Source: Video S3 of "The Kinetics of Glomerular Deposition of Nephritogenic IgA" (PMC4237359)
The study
In IgA nephropathy, a kidney disease, IgA antibody is found in the glomeruli, the kidney's filtering units. The authors inject serum or purified IgA from gddY mice, a strain that spontaneously develops this disease, or from healthy Balb/c control mice, into nude mice, and follow the IgA by microscopy and whole-body imaging.

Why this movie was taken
It is the real-time recording for the gddY IgA group; a companion movie shows Balb/c IgA. An anaesthetised female nude mouse had its kidney exposed, the surface of the lower pole sliced, and the kidney placed on a confocal laser microscope. One glomerulus is shown about 2 h after a single intravenous injection. Green: fluorescein-labelled 500-kDa dextran, too large to be filtered, which fills the blood vessels and shows whether their walls are intact. Red: purified gddY IgA labelled with Alexa Fluor 633. Yellow: overlap of the two. Single panel, 36 frames; frame interval and scale are not given, and no clock is printed.

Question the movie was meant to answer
Where, if anywhere, is the labelled IgA seen relative to the glomerular capillaries, and does its signal change during the recording?

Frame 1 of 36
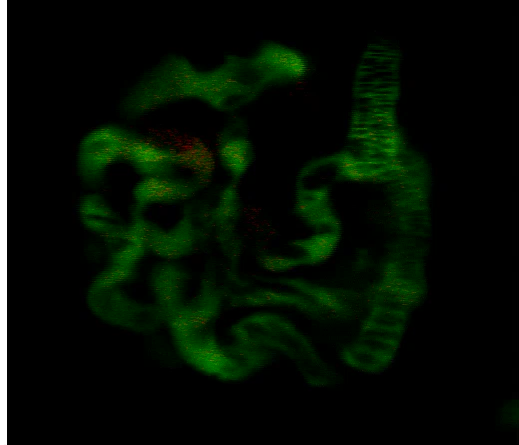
The glomerulus is a tuft of capillaries that filters plasma into Bowman's space through fenestrated endothelium, basement membrane and podocyte slits, while mesangial cells hold the loops together. Mesangial cells touch the endothelium directly, with the basement membrane separating them from the podocytes instead, and in other work they clear macromolecules that enter from the blood side (PMC8825785). The experiment asks whether circulating gddY IgA stays in the plasma, lodges in the capillary wall or mesangium, or leaks out.

About 2 h after injection the tuft is perfused: the 500-kDa dextran fills winding loops and a wider, straighter vessel that runs out past the tuft's edge, so it is perhaps an arteriole. Dark bands across that vessel are probably blood cells, which exclude dextran, swept past during the line scan. The spaces between loops and around the tuft are mostly dark, so there is no obvious bulk leak of dextran.

IgA is already uneven. Its strongest patch lies on and just beside one curved loop, partly overlapping dextran and partly outside it; a fainter patch sits in a dextran-free space between loops, and a third, weaker trace lies just outside the tip of the upper loop. These places could be capillary wall or mesangium, which are unlabelled here. Sparse specks within lumens may be circulating IgA or detector noise. One frame cannot show whether the patches persist.

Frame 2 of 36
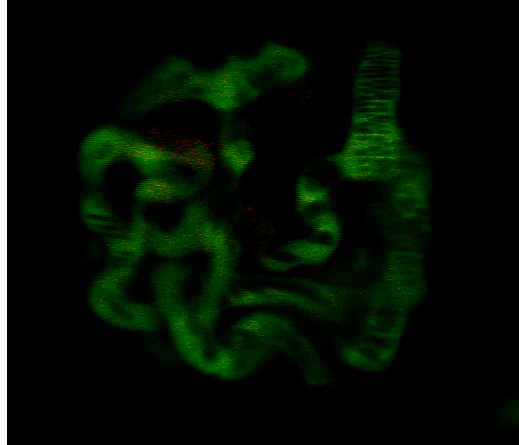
Blood keeps flowing through the tuft while the main IgA patches stay put, so this IgA is probably held in tissue rather than carried in plasma. Within several loops the dextran has redistributed: the curved capillary beside the wide vessel now has dark gaps in different places, and a narrow segment in the middle of the tuft has darkened while its neighbour filled. Blood cells displacing labelled plasma would do this, though a slight focal shift could contribute.

Against that changing plasma, IgA remains over and just outside the same curved loop, and the fainter patch persists in the dextran-free space between loops. A weak spot near the tip of the upper loop also recurs. Because these areas hold little dextran, bleed-through from that label cannot easily explain them; capillary wall or mesangium remains likely. The luminal specks, by contrast, tend to follow bright dextran, fitting either plasma IgA or bleed-through. Dextran shows no new leak.

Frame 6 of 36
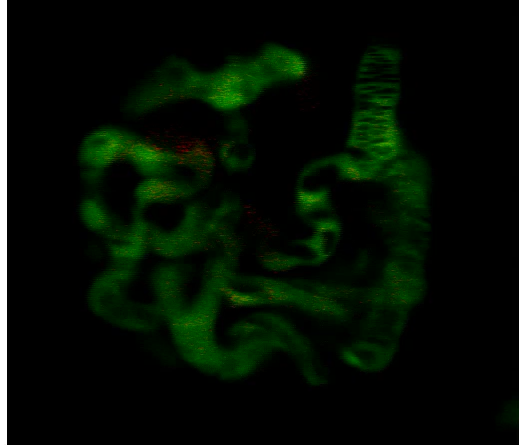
Blood cells are passing through the tuft in single capillaries, while the IgA patches neither move nor clearly grow. The small round capillary beside the main IgA patch alternates between filled and ring-shaped. In the curved capillary, dark gaps keep changing place, and the thin rim of dextran that already outlined the gap nearest the wide vessel in the first frame becomes distinct again. A blood cell nearly filling the lumen, with a sleeve of plasma squeezed around it, would look like this. Because the loop outlines hold still, the focal shift I allowed for earlier now seems less likely. That rim also joins the curved capillary to the wide vessel, so the two probably connect, though flow direction cannot be read at this sampling.

The main IgA patch stays over and outside its loop in every frame, and the fainter patch stays in its dextran-free space, with only flicker in strength. This supports retention in capillary wall or mesangium. Luminal specks still vary with the dextran, and no dextran leaks into the IgA-positive spaces.

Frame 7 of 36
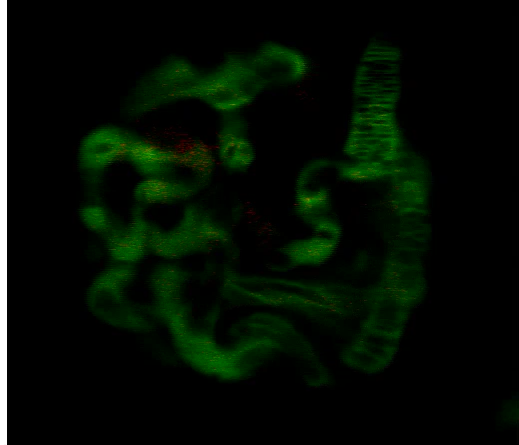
Blood cells keep displacing plasma from individual capillaries, while the two main IgA patches hold their places. The lower bend of the curved capillary, which held only strands of dextran around dark gaps, is now largely filled with plasma, but its end has emptied to a faint outline. The small round capillary has refilled too. The crossing capillary in the middle of the tuft has thinned to narrow lengthwise streaks, probably plasma squeezed past elongated or aligned blood cells. The gap near the wide vessel remains, which could mean a slow cell, a successor in the same place, or a bend partly out of focus.

This turnover separates two kinds of IgA signal. The bright overlap spot at one end of the crossing capillary faded with its dextran, as plasma IgA or bleed-through would. The patch between loops persists although dextran dropped in adjacent capillaries, favouring retention in tissue, probably mesangium. Neither main patch clearly grows, and dextran still does not fill the spaces around them.

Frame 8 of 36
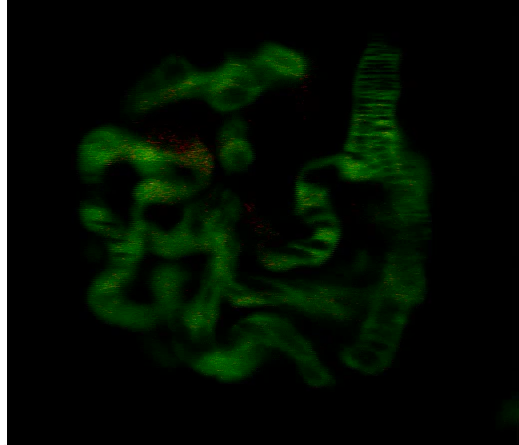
Blood cells are redirecting plasma among neighbouring capillaries again, and a vertical segment in the middle of the tuft that was nearly dark now carries dextran. The adjoining limb that ran unbroken into the lower loop is now interrupted. This probably reflects cells clearing one channel and filling another, though a slight local shift of the tuft through focus could contribute; the wide vessel and most loop outlines hold still. It also cautions that a dark area in one frame need not lie outside a capillary.

In the curved capillary, the emptied end has refilled while the bend is crossed by several dark gaps, as if a row of cells were passing. Dextran now reaches close to the IgA patch between loops, yet that patch neither moves nor brightens and still excludes dextran, so tissue retention remains likely. By contrast, the overlap spot in the crossing capillary returned with its dextran, as plasma IgA or bleed-through would. The main IgA patch only flickers.

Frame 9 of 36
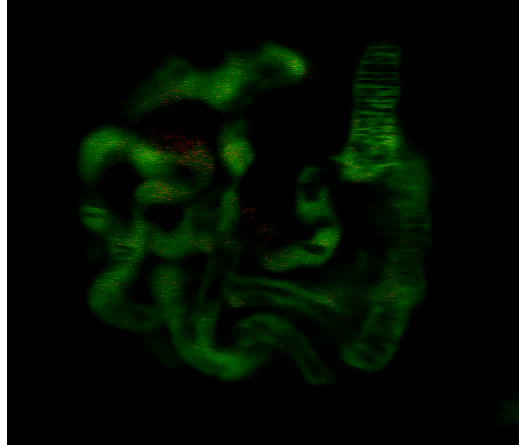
Plasma has shifted between neighbouring capillaries again. The central vertical segment that filled last time has emptied to faint outlines, while the limb beside it now runs unbroken into the lower loop. The small round capillary has brightened and tapers into a narrow limb below, suggesting that the two connect. The crossing capillary again carries plasma in lengthwise streaks, probably around blood cells. The thin rim linking the curved capillary to the wide vessel has vanished, so their connection remains unproven. Because several separate loops changed outline together, I was too quick at frame 6 to play down focal movement; slight tissue motion, perhaps from breathing, may add to blood-cell traffic.

The main IgA patch still lies over and outside its loop. The fainter patch also persists, just beyond the edge of the newly visible limb, without clearly growing or filling with dextran. Its position fits mesangium or capillary wall better than freely flowing plasma. Overlap brightens with dextran in the round capillary and weakens with it in the crossing one, consistent with plasma IgA or bleed-through.

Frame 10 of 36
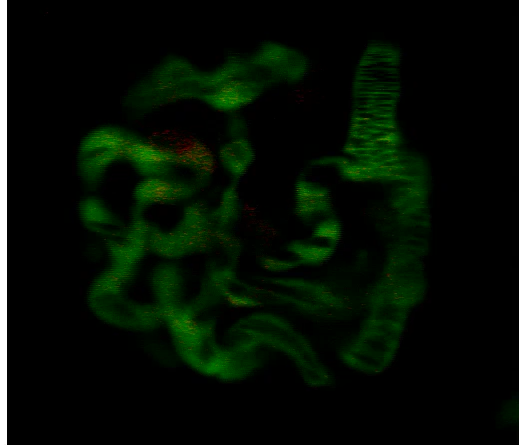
A train of blood cells now seems to be passing through the curved capillary, whose plasma is cut into short segments by dark gaps. The thin dextran rim around the largest gap has returned in the same place and again joins the wide vessel. This strengthens the case for a connection, which I called unproven when the rim vanished, though flow direction remains unreadable. The round capillary has dimmed to a faint ring, probably because a cell displaced its plasma or it shifted slightly in focus.

Its overlap signal fell with the dextran, as plasma IgA or bleed-through would. The weak IgA spot just outside the upper loop's tip behaves differently: it remains visible, if anything slightly clearer, although dextran in that tip has dropped. It may therefore be a third, smaller site of tissue retention, weak but brighter than other dextran-free gaps beside filled loops. The two main IgA patches hold their places without clear growth, and dextran still does not leak into the spaces around them.

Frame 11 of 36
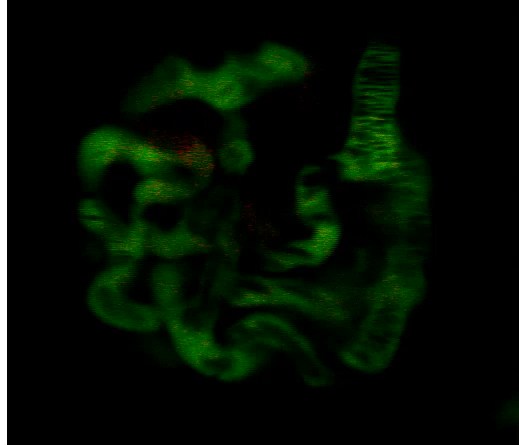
Blood cells have probably displaced plasma from the central vertical limb and the segment joining it to the neighbouring loop, which drop together to faint outlines. Meanwhile the crossing capillary refills along much of its length, and the curved capillary's bend becomes more continuous. A dark oval rimmed by dextran now sits in the lower loop, as a cell in passing plasma would look. The rim linking the curved capillary to the wide vessel is lost again, so slight focal movement remains possible.

The emptied limb lies right beside the IgA patch between loops, yet that patch keeps its place and approximate strength. This again argues against plasma IgA or bleed-through and favours retention, probably in mesangium or capillary wall. The main patch also stays without clear growth. The weak spot outside the upper loop's tip dims a little as dextran refills the tip but stays brighter than other dextran-free gaps, so a third, small retention site remains possible. Dextran still does not fill the spaces between loops.

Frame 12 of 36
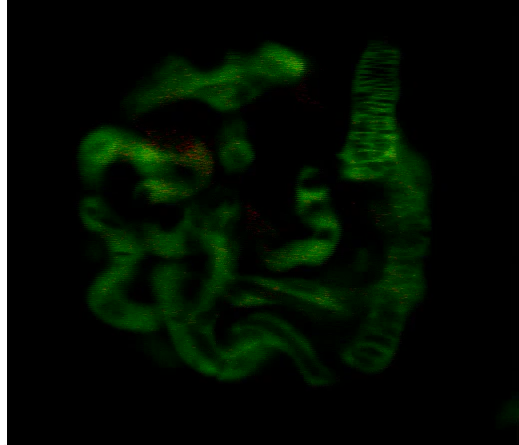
Plasma has returned to the central vertical limb, which now runs unbroken into the lower loop, so its emptying was temporary, as expected if blood cells had filled it. The dark oval in the lower loop is gone, and the crossing capillary has split into two dextran streaks around a lengthwise gap, probably one or more elongated cells. In the curved capillary, the end has filled while a rimmed gap now sits in the bend.

The limb has now gone from empty to full beside the IgA patch between loops, yet the patch neither moved nor changed beyond flicker, and dextran did not enter it. This strengthens the case for tissue retention, probably mesangium. Overlap in the lower loop, in contrast, weakened with its dextran. The main IgA patch holds its place. The spot outside the upper loop's tip is at its clearest so far with the tip full. It was also visible at frame 10 with the tip dim, so it does not simply follow the dextran, which favours a third, smaller retention site.

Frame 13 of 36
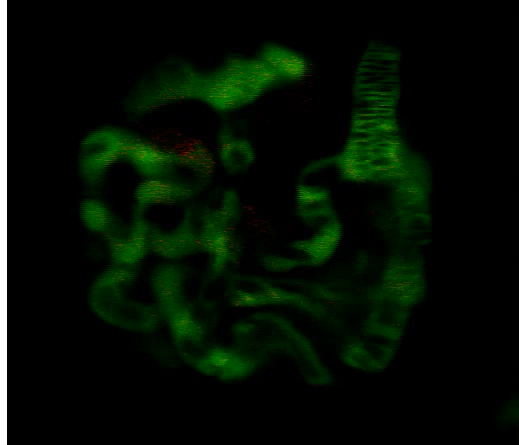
Blood cells have redistributed plasma within single capillaries again. The central vertical limb now carries more dextran in its upper part but has lost its run into the lower loop, where a dark oval sits beside a bright plasma plug, as a cell and the plasma next to it would look. The round capillary is a ring again, and one of the crossing capillary's two streaks has faded while the other strengthened. The thin rim joining the curved capillary to the wide vessel has returned in the same place for at least the third time, so a real connection that is intermittently filled or in focus is now likely.

Plasma brightened right beside the IgA patch between loops, yet that patch did not brighten and, if anything, is slightly weaker, within its usual flicker. Bleed-through would do the opposite, so retention, probably in mesangium, still fits. The main patch holds its place. The spot outside the upper loop's tip weakened a little although the tip brightened, so bleed-through does not explain it either. Dextran shows no new leak.

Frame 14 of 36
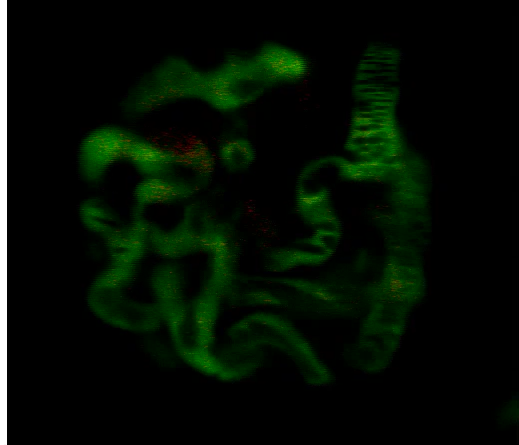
Plasma again fills the central vertical limb down into the lower loop, while the limb's upper part, full last time, dims. This limb keeps switching between the same two outlines. That recurrence suits a small rhythmic shift through focus, perhaps from breathing, at least as well as blood-cell traffic, so I may have credited cells too readily. Cells still best explain the curved capillary, where thin plasma bridges now separate dark gaps in the bend. Its rimmed gap beside the wide vessel has held for two frames, as a slow or adherent cell, or a bend partly out of focus, might.

The IgA patch between loops persists although dextran beside its upper end fell. With the previous frame, where dextran rose without it brightening, this argues against plasma IgA or bleed-through in both directions and favours retention, probably in mesangium. The main patch looks slightly fuller, within its usual flicker. The spot outside the upper loop's tip also keeps its place, weak but brighter than other dextran-free gaps. Dextran stays out of the IgA-positive space between loops.

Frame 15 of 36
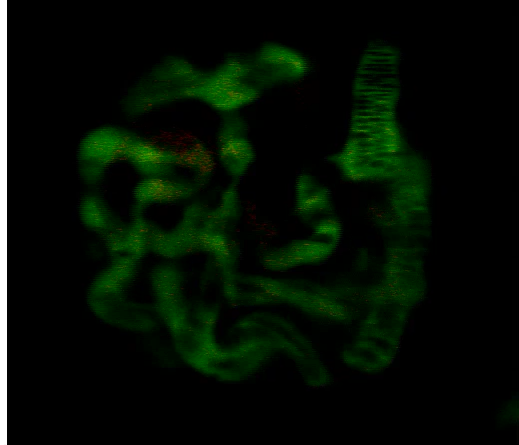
The tuft has partly returned to its state at frame 9. The round capillary is full and tapers into the limb below, and the rim between the curved capillary and the wide vessel is gone. The match is incomplete: the central vertical limb keeps plasma through its upper and middle parts and loses only its run into the lower loop, whereas at frame 9 its middle had emptied. So slight tissue movement through focus, perhaps breathing, may contribute, but blood cells are probably also shifting plasma independently. The wide vessel keeps a pointed stub where the rim was, consistent with a connection leaving the plane. Blood cells probably still explain the changed gaps in the curved capillary's bend and the refilling of the crossing capillary.

Both IgA patches persist across this change, so if focus did shift, they probably have some depth. The patch between loops does not brighten although plasma returned to the limb right beside it; this again argues against bleed-through and fits retention, probably in mesangium. The main patch is unchanged beyond flicker. The spot outside the upper loop's tip is a little weaker but still present. Dextran shows no new leak.

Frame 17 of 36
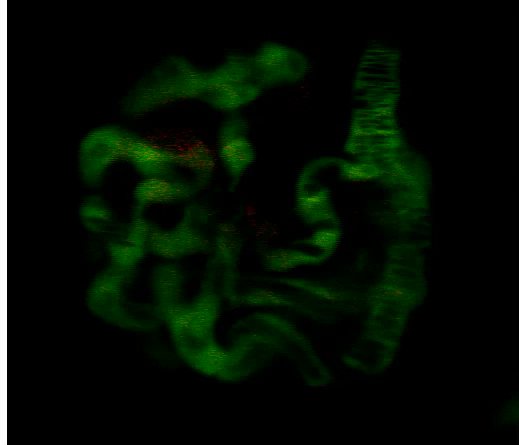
Plasma and blood cells keep exchanging places capillary by capillary, and the connection between the curved capillary and the wide vessel is now at its clearest. A thickened sleeve of dextran runs around the dark gap to a bright plasma plug at the wide vessel's edge. The curved capillary's end emptied briefly and refilled around a slender gap, while the crossing capillary broke into lengthwise streaks, as cells in passing plasma would produce. The round capillary went from full to ring and back, and is now full with the sleeve present. At frame 15 it was full without it, so these two changes are not locked together, although some tissue movement remains possible.

Dextran has dropped in the central limb, yet the nearby IgA patch persists, its upper end slightly more distinct. This again fits tissue retention, probably mesangial. The main patch has recovered within its flicker, and the spot outside the upper loop's tip strengthens and fades again without disappearing. Dextran shows no new leak.

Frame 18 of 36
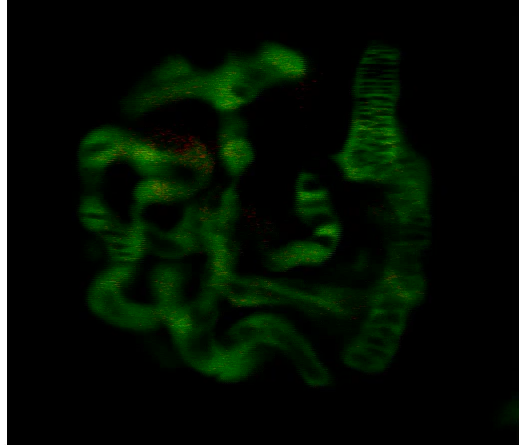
Plasma has returned to the central vertical limb, which now fills from just below the round capillary down to the crossing capillary and appears continuous with it. The limb running into the lower loop has dimmed, so the labelled plasma has shifted between neighbouring channels, probably as blood cells moved. The curved capillary's end has filled, while the rest is cut into short plasma bands by dark gaps, as passing cells would do. Its sleeve to the wide vessel is gone, leaving only a pointed stub. At frame 9 the sleeve was lost with the middle of the central limb empty; now that stretch is full, so these two changes need not follow one shared focal movement.

The IgA patch between loops is fainter and more scattered although the adjacent limb brightened, opposite to bleed-through; one such drop lies within its flicker and does not show clearance. The main patch holds, and the spot outside the upper loop's tip persists. Dextran shows no new leak.

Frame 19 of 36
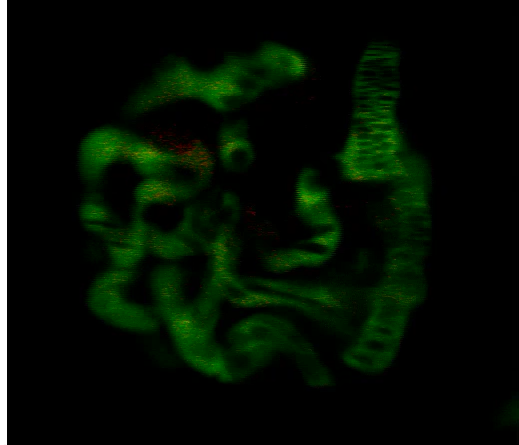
Plasma has moved back out of the upper central limb and into the limb leading to the lower loop, reversing the last exchange. The curved capillary's separate plasma bands have merged into a nearly continuous column, leaving a slender gap at the bend, as if most of a train of blood cells had passed. The round capillary is a ring again, and its short link to the upper loop has dimmed. Cells filling single lumens would explain this, though slight tissue movement could add to it.

IgA specks within the upper central limb vanished along with its dextran, as plasma IgA or bleed-through would. The IgA patch between loops stayed, with a small, sharper spot at its upper end and a slight rise overall, so the fainter signal last time looks like flicker rather than clearance. The main patch holds its place, slightly stronger where it overlaps the loop. This still favours retention in mesangium or capillary wall. The spot outside the upper loop's tip is at its faintest so far, although one such drop is also within what flicker would give. Dextran shows no new leak.

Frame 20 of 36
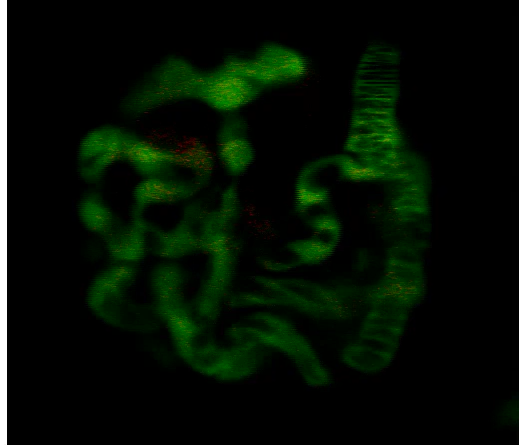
Plasma and blood cells have redistributed again, and the arched connection between the curved capillary and the wide vessel has reopened to view. A continuous strip of dextran now reaches a bright plasma plug at the vessel's edge. Its repeated return along the same path makes a real branch very likely; the dark area beneath could be a cell filling the lumen or simply the inside of a narrow bend. In the same capillary, the nearly continuous plasma column is cut by new rounded gaps, as if more cells have entered. The round capillary and the base of the upper loop have filled with plasma.

The IgA patch between loops is a little broader and more distinct, but this is within its flicker and not evidence of accumulation. It still lies in dextran-free space, while the main patch holds its place over and beside its loop. Both remain consistent with retention in mesangium or capillary wall, and dextran shows no new leak.

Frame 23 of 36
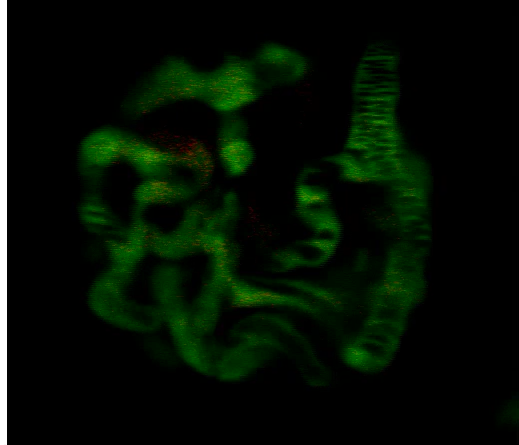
Blood cells are now displacing plasma in the upper loop. A dark gap opened in its neck and spread until the tip held only dim dextran around a darker core, probably one or more cells lodged or passing there. The small capillary on the tuft's outer side is again crossed by fine bands like those in the wide vessel, as it was in several earlier frames, suggesting that cells are moving quickly through it.

Lower in the tuft, the crossing capillary's inner end and the wide vessel's lower end brightened, dimmed and brightened together, while the nearby lower capillary did the opposite. Such linked alternation suggests slight rhythmic tissue movement through focus; the upper loop followed a different course.

The IgA patch between loops shrank and dimmed, then partly recovered, confirming that its broadening at frame 20 was flicker. The main patch holds. The spot outside the upper tip persists while the tip loses its dextran, so it is not bleed-through from that loop. Retention in mesangium or capillary wall still fits, with no new dextran leak.

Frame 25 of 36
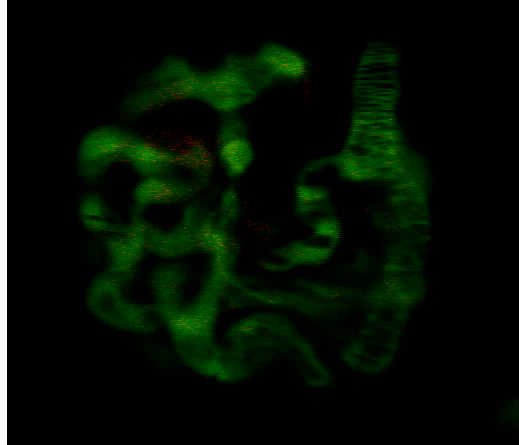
Blood cells have cleared the tip of the upper loop, which refilled with dextran and stayed bright, so the cells that darkened it were passing or only briefly held. In the curved capillary, plasma merged into a nearly continuous column, then new gaps cut it again, as if one group of cells left and another entered. Its arched link to the wide vessel stays visible throughout, further support for a real branch.

The crossing capillary thinned to faint streaks and the wide vessel's lower end dimmed, while the lower capillary brightened. This repeats the linked alternation noted at frame 23 and again suggests slight tissue movement, which the arched link does not follow.

The IgA patch between loops keeps its place in dextran-free space as plasma beside it changes, and the main patch only flickers. Retention in mesangium or capillary wall still fits, without visible accumulation or clearance. The spot outside the upper tip nearly vanished and then returned while the tip stayed bright, so it flickers independently of that loop's dextran. Dextran shows no new leak.

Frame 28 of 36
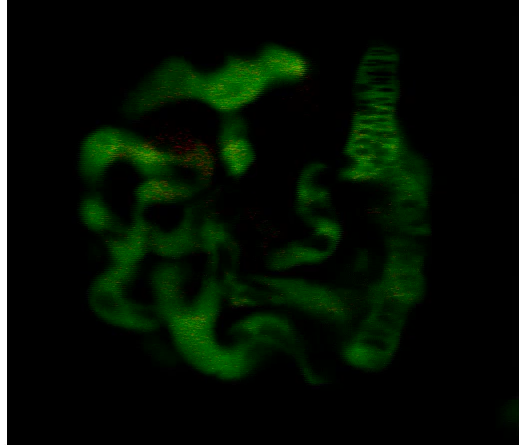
Plasma has again moved between the channels in the middle of the tuft. The central limb briefly carried a bright dextran column into the crossing capillary's inner end. The limb then broke into faint outlines while the crossing capillary filled farther toward the wide vessel. A plasma plug travelling outward past blood cells would do this, but sampling is too coarse to prove direction. IgA overlap at that inner end rose and fell with dextran, as plasma IgA or bleed-through would.

In the last step several capillaries changed at once. The upper and lower loops filled almost without gaps, the upper central limb emptied, and the curved capillary's arched link was cut to a hooked stub. The lower capillary's outer limb thinned as the wide vessel's lower end brightened. Plasma with few blood cells could fill the loops, but change in so many places together also suits a small tissue shift through focus.

The IgA patch between loops held its place, then faded in this last frame. A focal shift or flicker could explain that; clearance would need a sustained fall. The main patch persists, and dextran shows no new leak.

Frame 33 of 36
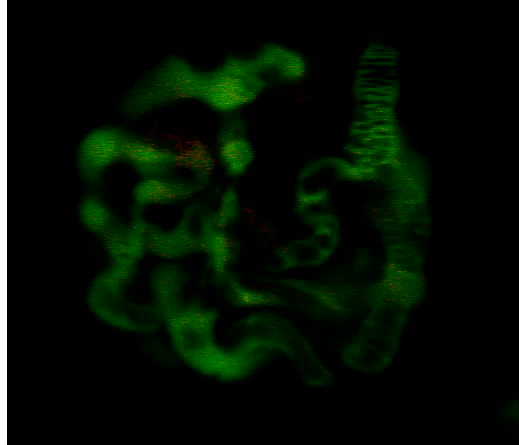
The tuft stays for four more frames in the altered state that began at frame 28. The upper loop and the round capillary stay bright, the lower loop fades only late, the upper central limb is nearly empty, and the curved capillary's arched link is missing. Limb and link then return together in the last frame. A spell of plasma carrying few blood cells could brighten single loops. The joint change, with a faint haze of dextran and IgA specks appearing at the wide vessel's inner edge, fits a small sustained shift in depth at least as well; a leak would also have to spread. The wide vessel's lower end dimmed at the start, so this is not the earlier frame-by-frame alternation.

Blood cells still partition plasma within this state. A rimmed gap in the upper loop's base gave way to one in its neck, and the curved capillary ended as a chain of rimmed gaps, probably a row of cells.

The IgA patch between loops recovered at once in the same dextran-free place, so its fading at frame 28 was brief. It stays separate from the bright column now filling the central limb. The main patch varies but neither moves nor steadily grows. Retention in mesangium or capillary wall still fits.

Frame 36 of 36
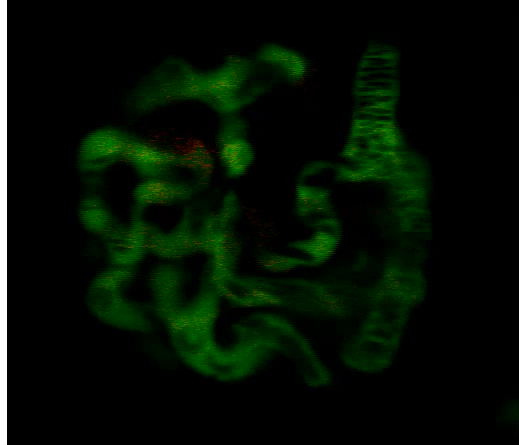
Plasma is being shared out again at a branch point in the middle of the tuft. The central limb first fed mainly the crossing capillary, then ran into the lower loop while the crossing capillary thinned to streaks. It now joins both, so they are probably two branches of one channel, with blood cells and perhaps slight tissue movement changing which one looks filled. In the curved capillary, the row of rimmed gaps has given way to longer plasma columns around a slender gap, as if most of the cells had left. Its arched link broke briefly and returned.

IgA overlap rose as dextran refilled the curved capillary's end, as plasma IgA or bleed-through would. The patch between loops became diffuse and faint but stayed in its dextran-free place, and the main patch and the weak spot outside the upper loop's tip persist. Over the movie none of them moved or steadily grew, favouring IgA already retained in mesangium or capillary wall. The patch between loops averages about a sixth dimmer in the last nine frames than in the first nine, too little to tell clearance from bleaching or focus. With no dextran leak visible, gross vessel damage is an unlikely explanation, but the exact compartment remains unproven.

